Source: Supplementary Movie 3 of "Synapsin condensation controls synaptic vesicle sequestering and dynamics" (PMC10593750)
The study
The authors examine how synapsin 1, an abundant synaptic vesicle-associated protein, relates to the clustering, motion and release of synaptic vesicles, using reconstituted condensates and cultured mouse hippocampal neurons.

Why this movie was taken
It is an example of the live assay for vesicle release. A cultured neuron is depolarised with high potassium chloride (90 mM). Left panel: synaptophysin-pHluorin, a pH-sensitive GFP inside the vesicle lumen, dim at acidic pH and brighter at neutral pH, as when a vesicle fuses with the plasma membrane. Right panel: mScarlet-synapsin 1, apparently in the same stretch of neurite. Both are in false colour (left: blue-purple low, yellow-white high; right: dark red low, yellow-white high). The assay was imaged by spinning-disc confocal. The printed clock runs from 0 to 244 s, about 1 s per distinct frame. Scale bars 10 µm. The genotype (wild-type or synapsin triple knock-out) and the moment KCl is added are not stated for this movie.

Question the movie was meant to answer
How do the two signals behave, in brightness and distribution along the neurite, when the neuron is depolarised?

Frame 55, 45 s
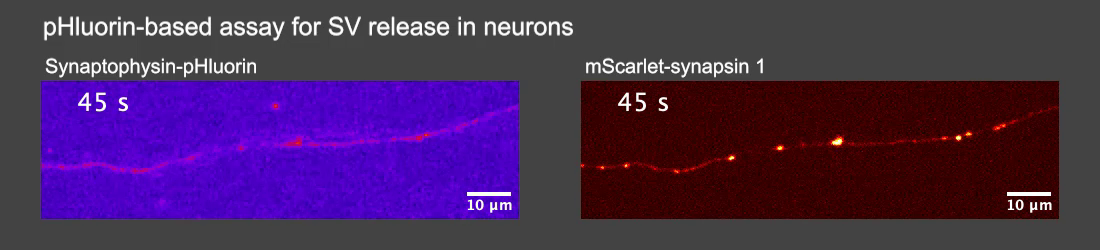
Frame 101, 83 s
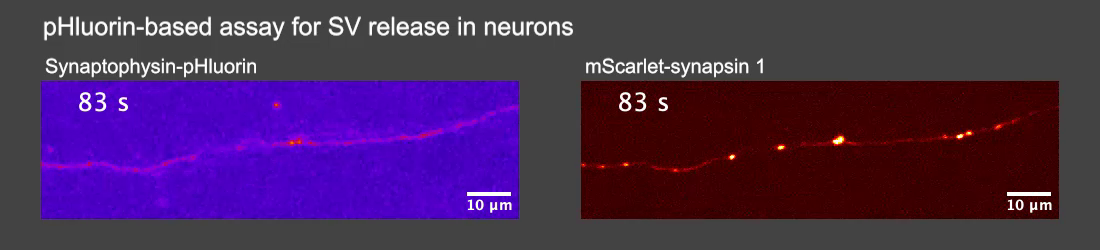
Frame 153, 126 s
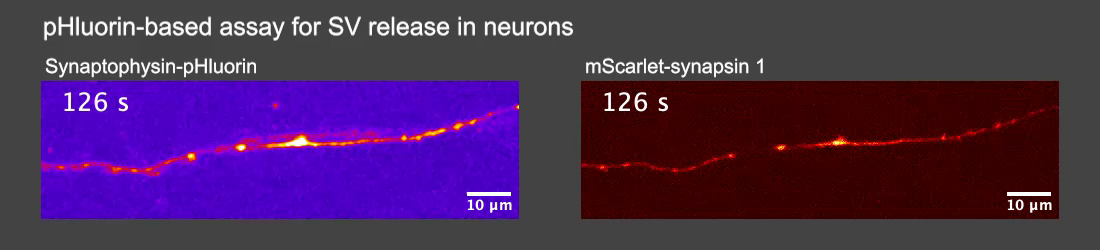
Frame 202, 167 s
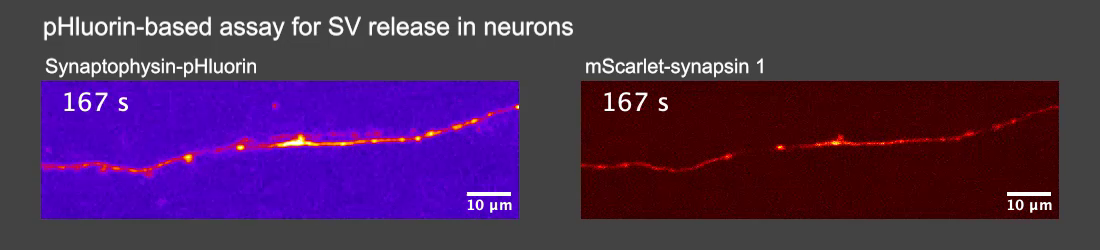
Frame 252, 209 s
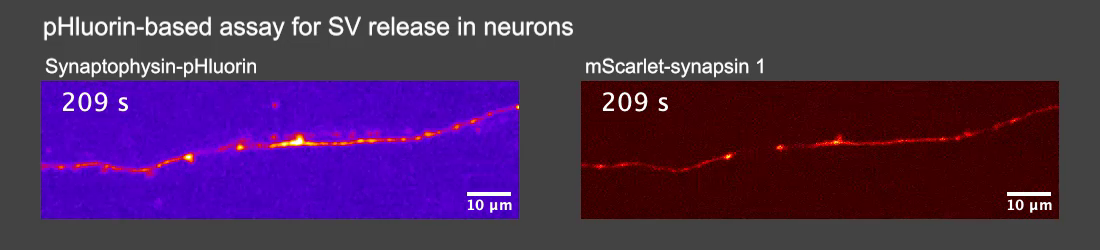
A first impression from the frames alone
Shaft fills with pHluorin over a distance that looks too long for lateral spread of surface reporter alone. Frames show: the shaft is still dim at 104 s, brightens first next to the largest cluster by 118 s, and is bright along nearly its whole length by 125 s. Synapsin is already raised there earlier, and reached half its gain before pHluorin (note 6). Established: membrane proteins usually diffuse along axons much more slowly than soluble proteins. Inference: membrane diffusion from the end boutons would probably cover only a few micrometres in about 20 s, so filling the middle suggests that vesicles, still acidic and perhaps carrying synapsin, first dispersed into the shaft and then fused or lost acidity there. That would make the shaft a site of late exposure, not just a sink.

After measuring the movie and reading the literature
Axon shaft brightens faster than ordinary membrane spread
In one axon under strong potassium stimulation, the vesicle-release reporter lit the synaptic swellings first and then, about 20 seconds later, a 20 µm stretch between them, faster than the published mobility of this reporter on the membrane allows, for a reason the movie cannot decide.

This rests on one axon in one compressed movie, and the experiments that would settle the cause (acid quench, shaft bleaching, a pH-insensitive vesicle tag) cannot be done on it.

What is seen is clear. After depolarisation synaptophysin-pHluorin half-rises at boutons by 95 s. The 20 µm shaft beside the largest synapsin cluster is still dim at 104 s and half-filled in its middle at about 118-123 s. The reader was right on this, but the front enters from both ends, not only from the cluster. Shaft width, position, background and debris are steady, so focus, drift and display are unlikely.

The reader argued that surface spread is too slow. With published synaptophysin mobility this holds: papers give about 0.2-0.35 µm²/s, and at 0.35 the model never half-fills the middle by 140 s. The long gap needed 1.3-2.5 µm²/s in 12 of 12 analysis settings, and synthetic tests recovered slow values correctly in 6 of 6 gaps.

The step from there to a local source is weaker. In its favour, 4 of 6 shaft gaps, of 5.7 to 22.5 µm, half-fill at 118 s, and ordinary spread plus a late common ramp fits well (R² 0.827). Against it, 2 of 6 gaps fill at 106 s; the contrast between short and long gaps shrinks or vanishes when boutons are defined differently; and a leaky-bouton model without any local source, but with fast spread, fits almost equally (R² 0.816). I therefore put a material local source at 0.45 and fast spread or membrane flow at about 0.4. Even a local source need not be fusion: loss of vesicle acidity under prolonged potassium would look the same, and a dim parallel process also brightens late.

The reader's further step, that dispersed synapsin-carrying vesicles did this, is poorly supported. Synapsin does come first in the long gap, but 3 of 6 shaft segments gain about threefold in pHluorin with little synapsin gain. One final frame shows new puncta in the shaft, perhaps acidic vesicles unmasked by NH4Cl, which the Methods add last, but they do not match the late gain.

The source paper reports the pHluorin rise and synapsin dispersal; Fig. 4g and Supplementary Fig. 14 have no shaft time course. The nearest paper opened, PMC2908741, already shows activity-dependent fusion of mobile vesicles, some while in transit between synapses. What remains is a delayed filling of a long shaft under high potassium, measured once and unexplained.

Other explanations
1. Lateral spread alone, with mobility 4-15 times or more above published values, membrane flow, or late release from bouton confinement. For: two-sided front, leaky-bouton fit R² 0.816, known rapid membrane-tension propagation in another neuron. Against: needs D 1.3 to 5 µm²/s. Not excluded: about 0.4.
2. Loss of vesicle acidity, or exposure of non-vesicular overexpressed reporter, under prolonged 90 mM KCl. For: a dim parallel process without evident synapsin rises too, once, at 120 s. Nothing decisive against. Part of the 0.45. A bath pH change acting only on surface reporter should give perhaps 1.5 times (established pKa near 7.1, inference), below the 2.6-5.4 times seen.
3. The reader's version, vesicles carrying dispersed synapsin and then fusing. For: synapsin precedes pHluorin in the long gap, and gains correlate along it (r 0.75), though both fall away from the same cluster; last-frame puncta match late synapsin (r 0.37). Against: 3 of 6 shaft segments (A, B, C) gain 2.8-3.7 times in pHluorin with synapsin gains of 0-1 grey, A reaching 3. About 0.15, within the 0.45.
4. Two-step KCl mixing: compatible with 1 or 2; addition time is not given.
5. Focus, drift, display, splice: controls steady. Below 0.05.

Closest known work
Nearest: PMC2908741 (opened). Mobile vesicle packets between synapses lose FM dye on stimulation (39% net loss); 65% of packets entered a flanking synapse during destaining, and some are fusion competent while in transit. Same idea of release between boutons; differs in dye and field stimulation. What is left as new: a roughly 20 s delayed pHluorin filling of a long shaft under sustained high KCl, in one axon, cause unknown.
PMC4598626 (opened): pHluorin-tagged synaptophysin spreads at 0.20-0.35 µm²/s, then is confined to the bouton; a minor fraction of synaptobrevin escapes into the axon. Differs in milder stimulation and small escape.
PMC5974336 (opened): synaptophysin-SEP D 0.17-0.19 µm²/s.
PMC6598641 (opened): about 0.01-0.05 µm²/s at ribbons.
PMC11580022 (opened): rapid membrane-tension propagation at bipolar terminals, also to the axon; supports rival 1.
PMC7578807 (search opening only): vesicle traffic between boutons on actin.
A remembered paper on extrasynaptic vesicle recycling was searched for and not returned: untested lead.

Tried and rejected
- Un-normalised diffusion fits: pHluorin R² 0.07 or less and synapsin below 0.3; positions were then normalised to their own plateau because calibre varies. The normalised synapsin fit was unusable (boutons lose signal).
- Gap-length scaling as proof of local sources: withdrawn. Across 12 settings short-gap D ranges 0.35-5, and length against half-time correlates weakly positively (0.23-0.60) with only 4-6 gaps. At the strictest threshold two left gaps merge into one of 18-21 µm that fills at 106-107 s around a weak bouton.
- Hand-placed gaps gave D from 0.3 to 5, including 5 and 1.0 for the left and right halves of the same long shaft, so no single uniform D describes it.
- Focus, drift and display: rejected.
- Last-frame puncta against late gain: no relation (r 0.06). The parallel process does not rise in that frame, a mark against NH4Cl unless it holds no acidic reporter.
- Segment E half-time too uncertain (101-122 s).

